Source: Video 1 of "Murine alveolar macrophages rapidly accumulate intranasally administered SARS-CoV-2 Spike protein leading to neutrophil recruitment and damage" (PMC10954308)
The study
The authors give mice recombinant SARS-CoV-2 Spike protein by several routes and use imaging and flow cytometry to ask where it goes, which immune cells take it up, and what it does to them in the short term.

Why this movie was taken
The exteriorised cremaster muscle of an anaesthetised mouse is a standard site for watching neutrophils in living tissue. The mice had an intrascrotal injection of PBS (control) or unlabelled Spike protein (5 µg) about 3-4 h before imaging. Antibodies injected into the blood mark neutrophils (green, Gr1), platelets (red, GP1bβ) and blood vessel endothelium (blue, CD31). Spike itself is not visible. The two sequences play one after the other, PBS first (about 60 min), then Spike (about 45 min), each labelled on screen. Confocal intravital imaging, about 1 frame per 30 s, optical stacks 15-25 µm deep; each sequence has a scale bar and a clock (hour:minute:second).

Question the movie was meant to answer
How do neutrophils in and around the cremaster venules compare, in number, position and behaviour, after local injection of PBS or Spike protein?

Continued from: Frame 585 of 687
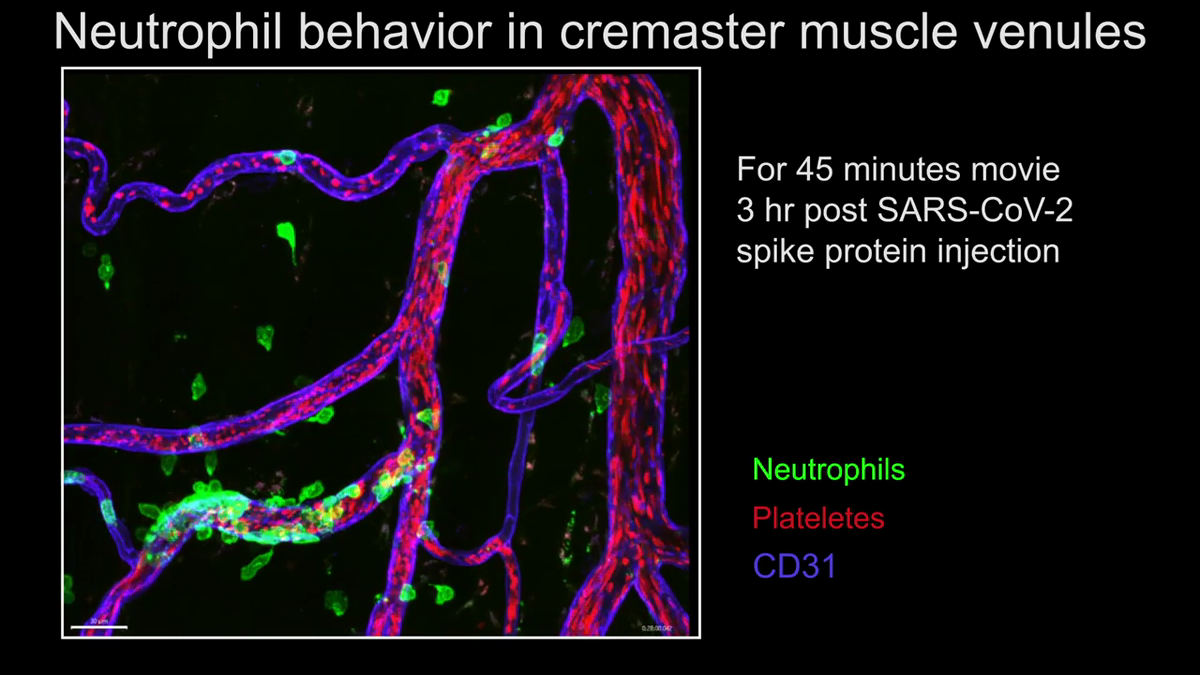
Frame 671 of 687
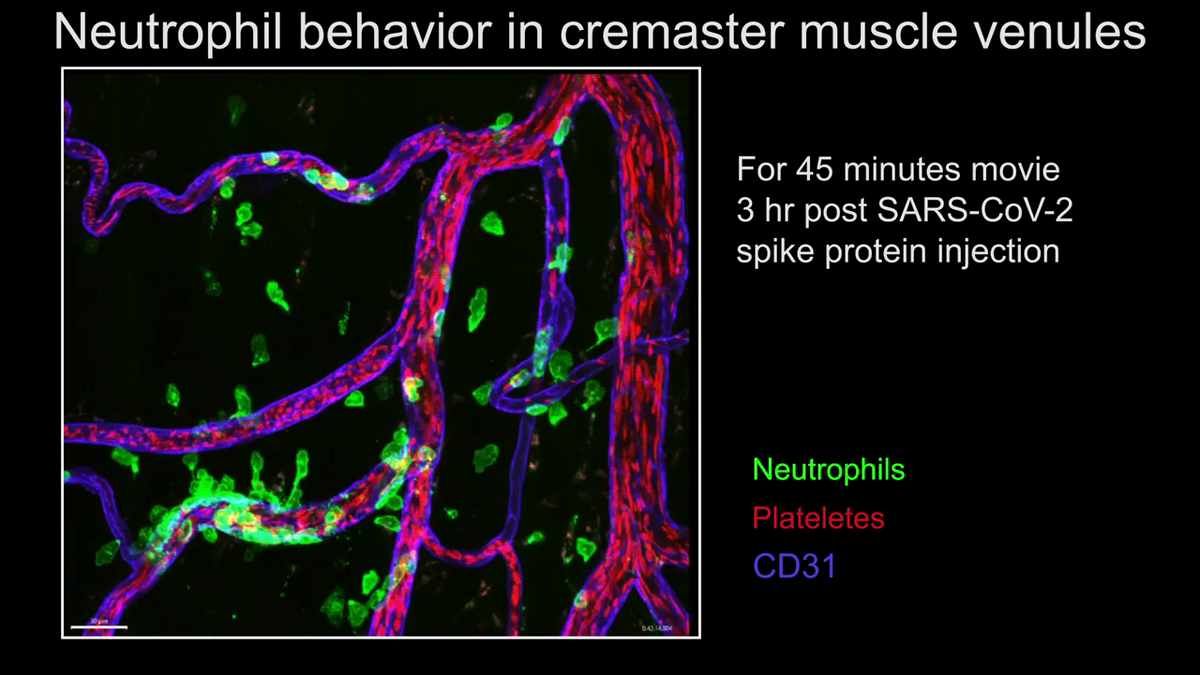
Neutrophils keep leaving the blood after Spike, and those already outside gather around the looped narrow vessel. By about 35 min they cluster there, and more collect by 42:14. Much of this cluster arrives through the tissue: between about 34 and 39 min three neutrophils from the hotspot side pass over or under the trunk and emerge on the loop side, and another creeps from the muscle up the thin vessel to the loop's bend. A separate pair or more stays lodged inside the loop's upper limb.

At the original hotspot, several cells facing the side venule stretch into stalked shapes still anchored at the wall, consistent with slow rear release. The stretch toward the junction holds fewer adherent neutrophils after about 37 min, and platelet streaks show through again. Cells there have probably emigrated or detached faster than they were replaced. Adhesion spreads instead to the lower trunk, where neutrophils collect on and beside the wall from about 36 min.

Roughly twice as many neutrophils now lie clear of vessels, about 25. They are often polarised but point in different directions, which fits searching rather than swarming.

A trunk neutrophil between the junctions holds from about 34.5 min. Its GP1bβ overlap could mean bound platelets or projection, but streaks persist downstream. A new row in the winding vessel is probably rolling or recently captured cells.

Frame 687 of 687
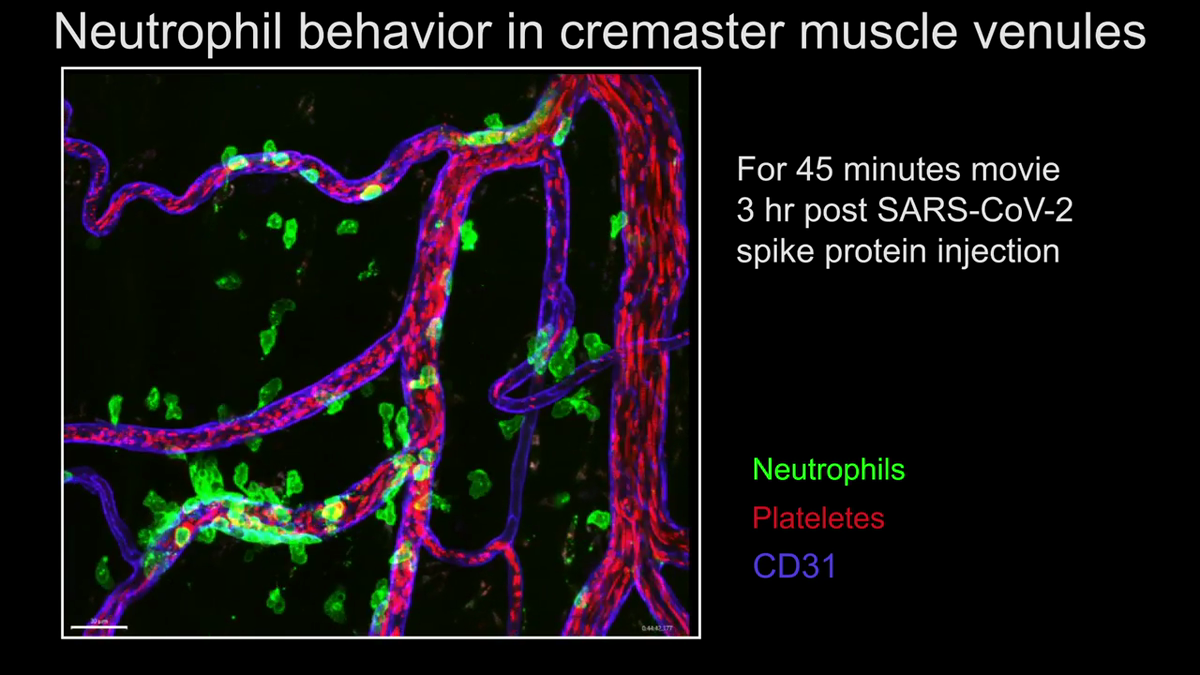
After Spike, neutrophils keep passing from adhesion to exit, and the recording ends with emigration still under way. At the hotspot's junction with the trunk, cells bunched against the wall stretch into two finger-like bodies in the muscle within about 2.5 min. A long-stalked cell nearby releases its rear within about 30 s and migrates to the side venule, where it overlaps the wall by 44:42.

Several cells in the winding vessel hold their places for more than a minute, and some now bulge outward at the wall, favouring capture over rolling alone. The trunk neutrophil stays arrested but spreads across the vessel. At the loop, cells over the bend creep along it to join those beside its upper limb or its lower side, so the bend clears by onward crawling. One neutrophil migrates alongside the trunk to meet another, without a larger swarm forming.

A Gr1 row appears at the upper junction only at the end, probably rolling. Platelet streaks persist, without evident occlusion. Overall, PBS shows mainly intermittent rolling, whereas the Spike field shows sustained adhesion and abundant emigration; one field per condition cannot establish causation.

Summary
Neutrophils leave venules by rolling, arresting, crawling and crossing the endothelium; in other work, selectins, then chemokines and integrins, drive these steps.

After PBS, the venule captured few cells. One neutrophil had emigrated by 12:51. Rolling came in bouts from about 5 min and grew heavier from about 30 min; a few cells arrested, one at the curve for about 8 min. A side-branch neutrophil held for about 52 min, then emigrated near 53-54 min and crawled along the vessel's outer face at about 15 µm/min.

In the Spike field, a short venule segment was already crowded at 0:00. Over the first 14 min it stayed packed, neutrophils emerged around it, and one left the trunk near 7-8 min. Adhesion spread toward the trunk junction, and a dozen or more cells lay clear of vessels by 28 min. By 42 min there were about 25, with a second cluster around the looped vessel, fed at least partly by cells crawling through the muscle. Exit continued to 44:42. Platelets kept streaming in both fields, without evident lasting occlusion.

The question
The movie answers partly. The difference between the two fields is clear. With PBS, neutrophils are few or transient, mostly round and inside the lumen (frames 1, 263, 409), with two emigrations in an hour; beaded rows probably repeat the same rolling cells, so they inflate counts. With Spike, neutrophils are numerous from the start (frame 413), adhere at walls, and increasingly occupy the muscle as irregular, polarised cells (frames 585, 687). Spike therefore accompanies a shift from rolling to adhesion and emigration.

The cause remains open: there is one field per condition, vessel layout differs, onset was missed, and PBS does not control for protein load or endotoxin contamination. Gr1 antibodies can also label some monocytes.

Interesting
1. Exit is patchy: one segment is crowded while the widest venule is largely spared (frames 413, 585). Perivascular mast cells, which mark most such hotspots in TNF-stimulated cremaster (PMC9672103), local ICAM-1 or lower shear could explain this. I am confident of the pattern, unsure of the cause. Test by imaging mast cells, macrophages, ICAM-1 and flow speed together, then depleting mast cells or blocking ICAM-1.

2. Emigrated neutrophils pass over or under vessels and creep along their outer walls: two cross the side venule, three cross the trunk, and others follow the looped vessel (frames 431, 531, 635). The loop cluster therefore need not mean exit from that narrow vessel. I am confident of the routes, less sure that all stay outside the endothelium. Test with faster three-dimensional tracking and pericyte and basement-membrane labels.

3. Gr1 and GP1bβ overlap in adherent cells, including the arrested trunk neutrophil (frames 585, 671, 687). Bound platelets could help activate neutrophils, but projection could give the same overlap. My confidence is low. Test in single optical planes, then by blocking P-selectin–PSGL-1 (which also affects rolling) or depleting platelets.

